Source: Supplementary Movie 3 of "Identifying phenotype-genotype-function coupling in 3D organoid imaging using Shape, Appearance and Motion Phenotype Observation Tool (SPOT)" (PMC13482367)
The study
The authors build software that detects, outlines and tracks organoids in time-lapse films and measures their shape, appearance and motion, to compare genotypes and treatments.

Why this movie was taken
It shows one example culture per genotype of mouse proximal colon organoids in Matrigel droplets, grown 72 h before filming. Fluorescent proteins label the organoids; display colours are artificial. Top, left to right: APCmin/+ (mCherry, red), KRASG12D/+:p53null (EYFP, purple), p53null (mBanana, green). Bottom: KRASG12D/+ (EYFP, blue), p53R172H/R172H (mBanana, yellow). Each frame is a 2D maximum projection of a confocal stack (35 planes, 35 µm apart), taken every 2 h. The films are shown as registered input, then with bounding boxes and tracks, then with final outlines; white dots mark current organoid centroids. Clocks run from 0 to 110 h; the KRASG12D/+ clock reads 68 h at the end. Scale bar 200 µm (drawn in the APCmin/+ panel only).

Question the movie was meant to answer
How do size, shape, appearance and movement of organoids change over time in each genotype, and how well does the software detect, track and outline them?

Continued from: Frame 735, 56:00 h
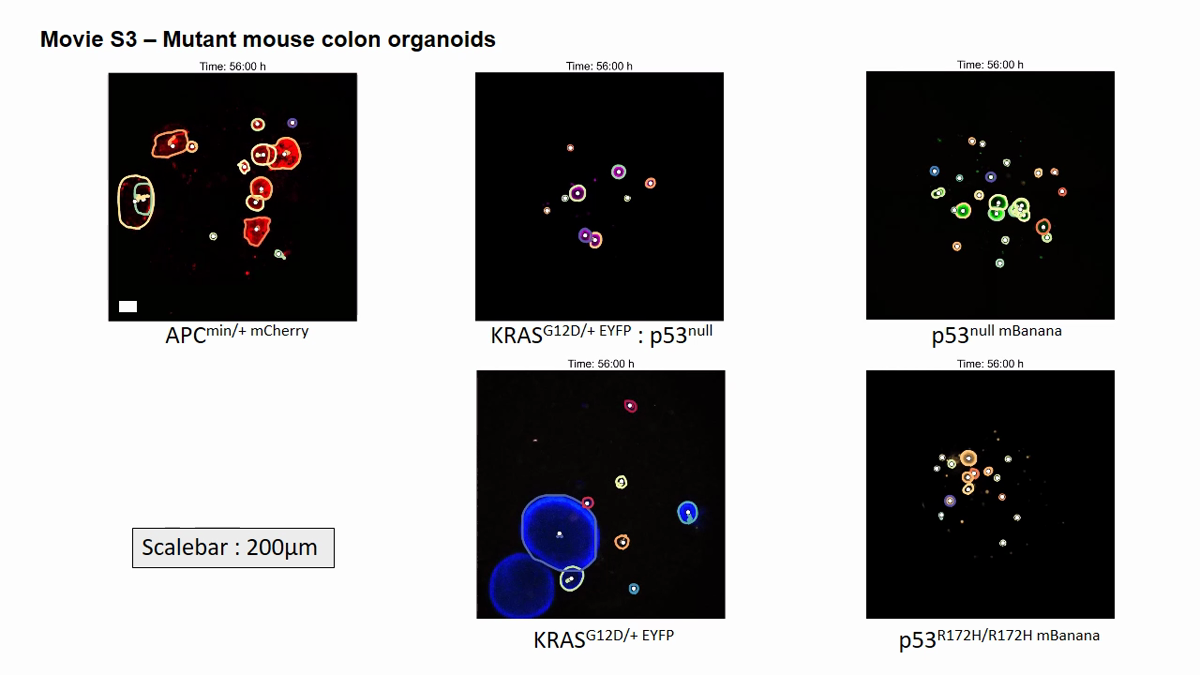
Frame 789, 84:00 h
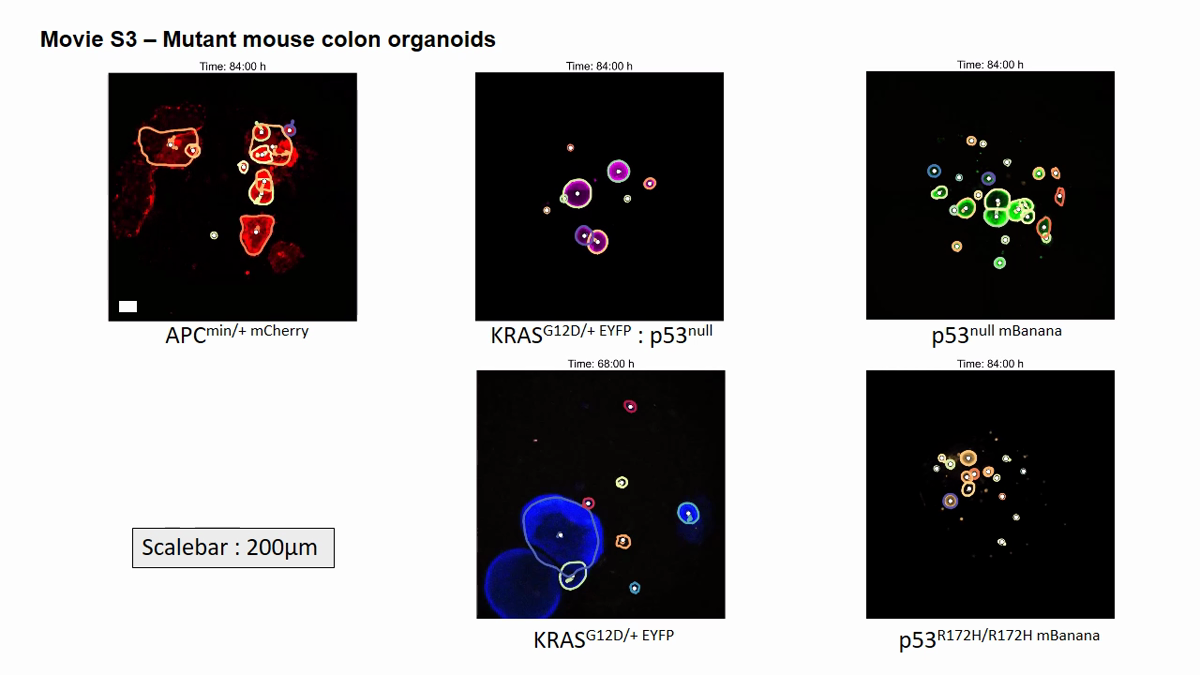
APCmin/+ epithelium flattens and crawls outward, and the thinner it gets, the less of it the outlines capture. The small lower organoid loses its outline by 60 h, then widens steadily into a dim, speckled patch about twice its 56 h width and five times its area. The left-edge sheet loses its outline after 72 h, yet its mCherry margin keeps advancing. The upper-left outline holds only the brighter core, with a faint skirt beyond it. Outline-based sizes therefore underestimate spreading most in this genotype. In the central column, two rings become compact and bright in turn, at about 66–72 and 72–76 h, probably by deflating.

The two separate KRAS-G12D/+:p53-null cysts widen about 1.5-fold or more and stay round, consistent with sealed lumens. Central p53-null rings also enlarge, and one isolated p53-R172H ring widens about 1.4-fold while the others barely change.

The largest KRAS-G12D/+ cyst turns angular by about 66 h, with a thickened, folded EYFP rim, but its overall width hardly falls by 68 h. This suggests partial pressure loss or local wall folding rather than full collapse.

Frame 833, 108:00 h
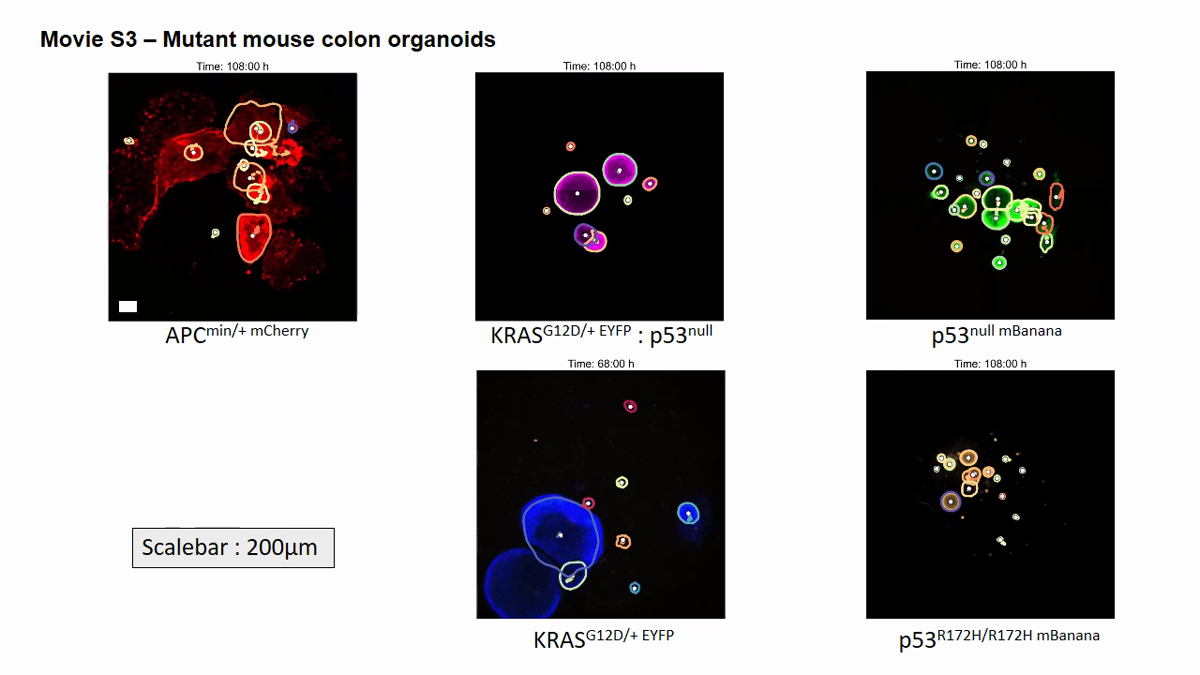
APCmin/+ epithelium spreads as sheets whose edges behave differently. The upper-left sheet extends a tapering front toward the central column and joins its dim skirt at about 96–98 h; the narrow neck then widens. Its inner margin is a smooth, concave, bright mCherry arc, while its outer margin is ragged and speckled. In other epithelia, contractile actin cables form at concave edges and crawling dominates at convex ones (PMC12527913, PMC10482382). The arc is therefore probably a thickened edge under tension and the ragged margin a crawling front; mCherry cannot show this directly. The top of the column also sends a skirt upward from about 96 h, whereas the dense mass midway down shrinks. Small dim bodies scatter beyond the old collapsed cyst instead of forming a sheet, and the lower triangular organoid stays compact, so neighbours respond differently. Only a small core of the upper-left sheet is still outlined, and the large left-edge outline at 96–98 h holds mostly dim, thin tissue and gel.

The two separate KRAS-G12D/+:p53-null cysts widen about 1.5-fold around fixed centres, narrowing the gap between them by inflation, not migration, while one of the touching pair shrinks abruptly at 86–88 h. One central p53-null ring crumples and an edge cluster spreads; one isolated p53-R172H ring widens about 1.35-fold. Most others change little.

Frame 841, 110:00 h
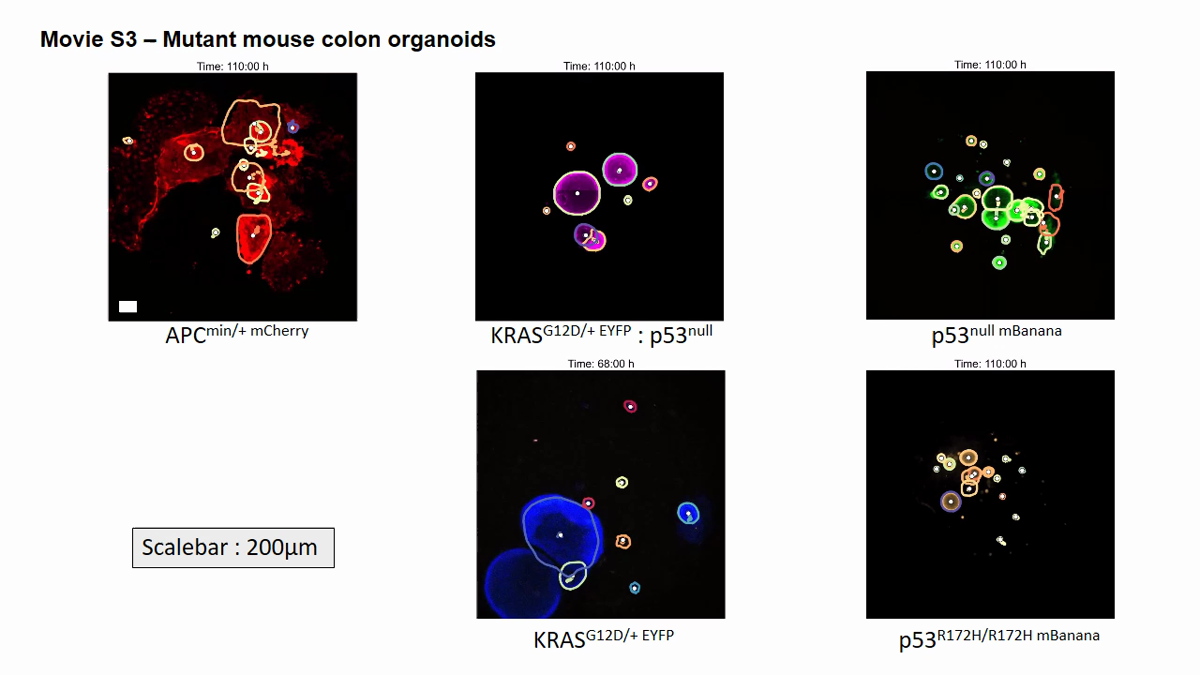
The epithelia barely change over this last 2 h step, and the clock then holds at 110 h, so the later stillness is not evidence that growth or spreading has stopped.

The one probable change is in APCmin/+, where the band joining the upper-left sheet to the central column seems to fill in slightly along its concave inner margin. This would fit cells advancing into the curve, or an edge under tension straightening, but one small step cannot separate these. The dense masses and the triangular organoid keep their form.

The two separate KRAS-G12D/+:p53-null cysts stay round and almost the same width, as expected if their lumens remain sealed; 2 h is too short to show whether inflation has slowed. p53-null and p53-R172H organoids also hold.

At this endpoint the outlines fit the compact, closed organoids best. Most of the APCmin/+ sheet and the whole second KRAS-G12D/+ cyst remain unoutlined, so outline sizes would understate both spreading and inflation.

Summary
Colon organoids are closed epithelia that grow by adding wall cells and probably by pumping fluid into a lumen. They stay cyst-like only while the wall seals and holds. At 0 h nearly all are small and round. KRAS-G12D/+ cysts inflate early: two reach roughly four to five times their starting diameter by 68 h, where that clock stops. The larger dents and folds at 62–68 h, and an isolated organoid gains a dim, spreading fan from about 46–50 h. Two KRAS-G12D/+:p53-null cysts inflate steadily and stay round to 110 h, ending more than fivefold wider; one of a touching pair shrinks abruptly at 86–88 h. The largest APCmin/+ cyst swells, then shrinks at about 38–44 h, and three neighbours fold in turn between 66 and 88 h. Other APCmin/+ epithelium flattens into sheets, whose fronts meet at about 96–98 h, probably by cell crawling, while small bodies scatter from the collapsed cyst. Central p53-null rings enlarge up to about fivefold and crowd together, one crumples, and an edge cluster spreads. Most p53-R172H organoids change little, but one isolated ring widens steadily, about threefold.

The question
The movie answers this partly. Comparing 0 h with 110 h shows size, shape and appearance diverging: APCmin/+ becomes spread and folded, both KRAS cultures form large cysts, p53-null expands in some rings and p53-R172H mostly little. Centroids of compact organoids hardly move, so most motion is expansion or spreading. With one culture per genotype and a shorter KRAS-G12D/+ film that plays more slowly in the first pass, genotype effects cannot be established. The software follows compact, separate organoids well, but handles crowded, dim or spreading tissue poorly. At 62 h one huge KRAS-G12D/+ box holds mostly gel. At the end, most APCmin/+ sheet and the second KRAS-G12D/+ cyst lack outlines, so the largest changes are undermeasured.

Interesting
First, APCmin/+ sheets carry a smooth, concave, bright mCherry margin opposite a ragged one, with compact rings remaining among them. The arc may be a contractile edge, since in other epithelia cables act at concave edges and crawling at convex ones (PMC12527913). I am confident of the shape, not the cause. Image actin, myosin and depth relative to the dish, then inhibit myosin or embed organoids farther from the dish.

Second, similarly small KRAS-G12D/+:p53-null neighbours end very differently: two inflate greatly while others stay tiny. Founder cell type, lumen sealing or ion transport may differ. The divergence is clear, the cause unknown. Track single-cell founders with stem-cell reporters, and test swelling with forskolin or a CFTR inhibitor.

Third, sudden shape loss occurs in APCmin/+, KRAS-G12D/+, KRAS-G12D/+:p53-null and p53-null cysts, and none visibly reinflates, so it does not belong to one mutation. Leakage is moderately likely; in pancreatic organoids, raising wall permeability lowers lumen pressure and destroys the spherical lumen (PMC12807866). Contraction or folding could contribute, especially in KRAS-G12D/+, whose width hardly falls. Film every few minutes with fluorescent dextran and a junction marker, and compare with laser puncture.

